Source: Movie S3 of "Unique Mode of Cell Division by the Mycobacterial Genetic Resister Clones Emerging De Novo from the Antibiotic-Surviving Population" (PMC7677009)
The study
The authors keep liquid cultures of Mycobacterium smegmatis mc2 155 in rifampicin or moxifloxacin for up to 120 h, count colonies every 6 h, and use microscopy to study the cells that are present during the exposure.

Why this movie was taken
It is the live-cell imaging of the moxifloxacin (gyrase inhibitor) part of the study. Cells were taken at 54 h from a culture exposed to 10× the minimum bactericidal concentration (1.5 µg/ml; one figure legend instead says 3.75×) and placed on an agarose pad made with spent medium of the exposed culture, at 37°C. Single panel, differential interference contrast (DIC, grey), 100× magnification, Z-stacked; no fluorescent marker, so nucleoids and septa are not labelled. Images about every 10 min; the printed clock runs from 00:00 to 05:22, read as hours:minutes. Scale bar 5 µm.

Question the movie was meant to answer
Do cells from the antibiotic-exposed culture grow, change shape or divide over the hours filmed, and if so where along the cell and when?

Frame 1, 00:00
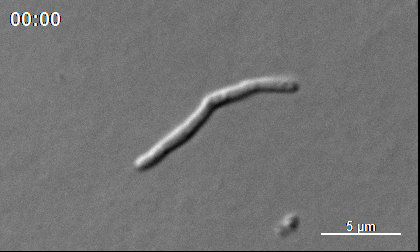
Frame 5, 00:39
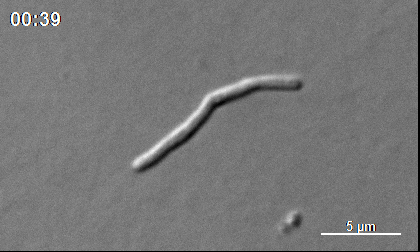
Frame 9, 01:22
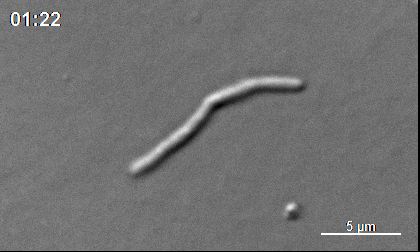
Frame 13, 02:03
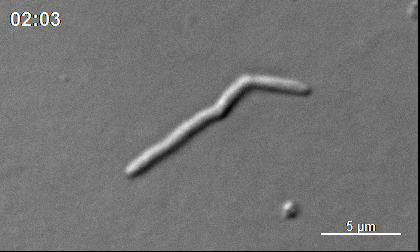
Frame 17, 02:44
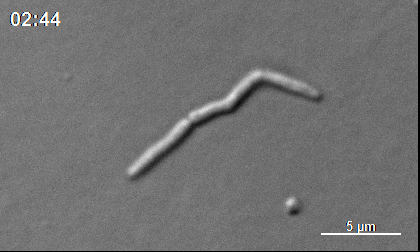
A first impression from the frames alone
All three later joints may already exist as bends in the first frame, so the 'filament' may be a chain of four compartments before any cleft opens. Seen: besides the kink and the bend that becomes the elbow, the arm that later carries the first cleft has a faint bend throughout 00:00-01:42, which the notes did not link to that cleft. By rough measurement it lies about 2.2-2.5 µm from the kink, and the first cleft at 02:13 lies about 2.7 µm from the kink. The other bend and the second cleft are both about 2.5 µm from the kink. At 00:00 the bends divide the roughly 12 µm into about 3.6, 2.4, 2.6 and 3.2 µm, not far from quarters. Before the clefts, nearly all added length lies outside the two outer bends. Inference: this suggests two earlier rounds of septation without separation, with growth only at the two true poles. The long form would then be partly a failure of cell separation (outer wall or septal hydrolysis), not only an SOS-type block of septation. Polar growth of one undivided cell would also leave the middle unchanged, so the growth pattern alone does not prove septa.

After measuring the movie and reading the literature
One of three early bends clearly foretells splitting
In one long mycobacterium from a moxifloxacin culture, three bends last from the first frame, and the first split opens beside one of them, but the other two splits fit only loosely, a second filament does not repeat it, and nothing shows whether the cell was already divided inside.

The reader proposed that all three later joints exist as bends in the first frame, so that the filament is a chain of four unseparated cells. The bends are real in this one filament. One of three joints clearly opens beside a bend; two fit loosely. Whether septa existed cannot be tested: DIC shows none, and no dye or bleaching data exist. The repeat test came out negative, in 0 of 2 other movies.

Traced in every frame, three bends last from 00:00 to 01:42: about +10° in the lower-left arm, -32° at the kink and -19° in the other arm. They exceed a synthetic straight arm and survive changes of shading angle. The first cleft opens 2.4-2.6 µm from the kink, beside the bend at 2.28, passing the reader's 0.5 µm test. Against this, finer chords show other undulations as large, and 43% of the arm lies within 0.3 µm of one. The elbow joint is 0.4 µm or more off. The open midpoint joint is 0.8-0.9 µm off when measured from the first cleft, yet agrees when measured from the right pole. Quarters are approximate.

Growth before the clefts is 0.29 and 0.43 µm/h in the outer parts and about zero between. Polar growth of one undivided cell predicts the same.

Between 01:42 and 01:52 the kink reverses from -31° to +20° and the elbow goes from -13° to -42°, while arm and kink become roughly a mirror image. Rolling of a rigid filament would have mirrored the elbow too, so it is excluded. A weakened joint some 20 minutes before the first obvious cleft is likely, though elastic bending remains possible. It says nothing about 00:00.

In S1, 0 of 3 joints match lasting bends by every reference (0.2-1.5 µm off). In S2, one of two joints forms at an existing neck. Both are rifampicin cells.

The nearest known result is that mycobacteria divide at inherited surface troughs; siblings may also look undivided by light microscopy. The source claims multiseptation before multiple constrictions and labels this movie so, but marks no early bends. What is left as new is a single filament with one close match.

I favour marked future division sites (40%) only slightly over incidental bends (35%), with a ready-made chain at 20%. The cause is untested. Membrane dye, or bleaching a cytoplasmic protein across the bends in many filaments, would decide.

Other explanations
(1) Incidental bends, match partly by chance (about 35%). For: frequent short-chord undulations, 43% chance match in the left arm, loose fit at 2 of 3 joints, S1 mismatch. Against: with long chords few bends stand out, and the sharpest two lie near later joints.
(2) Reader's model, four septated unseparated compartments at 00:00 (about 20%). For: three joints are visible within about 40 min (02:13-02:54); siblings can look undivided by light microscopy; the source reports multiple septa, by TEM of rifampicin cells. Against: no contrast notch consistently fixed at the bends in frames 1-11 (insensitive); no growth at inner sites for 100 min, though new poles can lag; only 13.5% of rifampicin cells septated and 24% of those multiseptate. Septal hydrolysis or outer-wall failure: no direct evidence.
(3) Tracing/DIC artefact or other (about 5%): the bends are stable to shading angle and synthetic control.
The 01:52 shape change is a separate question. A rigid roll of the whole filament would have turned the elbow from -13 to +13°; it went to -42°, so that is excluded. A roll of the left part with a hinge at the elbow, hinges at kink and elbow, or elastic bending by the pad all remain. A weakened joint at 01:52 is likely but inferred; it says nothing about 00:00.

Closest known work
Nearest opened: PMC5871693 (passages), a review stating that inherited surface wave troughs set mycobacterial division sites over generations (Eskandarian 2017, original not found here). Same: sites marked in advance. Differs: AFM troughs, not DIC bends in a drug-exposed filament with several joints. Left as new: one such filament, with one close match.
PMC6978421 (opened): immobile surface fiducials, polar growth, siblings that look undivided by light microscopy; no drug filament. PMC3585148 (opened): RipA depletion makes M. smegmatis chains, the known form of the separation-failure idea; genetic. PMC3438161 (opened): septum placement; mentions V-snapping. PMC7677009 (source, opened): multiseptation then multiple constrictions. PMC6414640 (abstract only): E. coli filaments after ofloxacin.

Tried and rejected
Contrast dips as a septum readout before 02:13: many weak dips, none consistently fixed to the bends; the same readout finds the first cleft afterwards (-11 to -16 against noise of 3-4), so the negative is usable but insensitive. Rigid roll of the whole filament: excluded by the elbow. S2 tracing failed by both methods (low contrast, cell along the shear axis); eye only. The second tracer on S1 was noisy at the ends and joints and was not used. My first draft put the S1 middle joint 1-1.5 µm off; measured from the upper pole it is about 0.6, so the range is now 0.6-1.5. It also said the fourth bend argues against ready-made septa; without a septal marker it does not, and that is withdrawn. Literature searches for fluoroquinolone-induced multiseptate mycobacteria gave only the source as a direct hit.

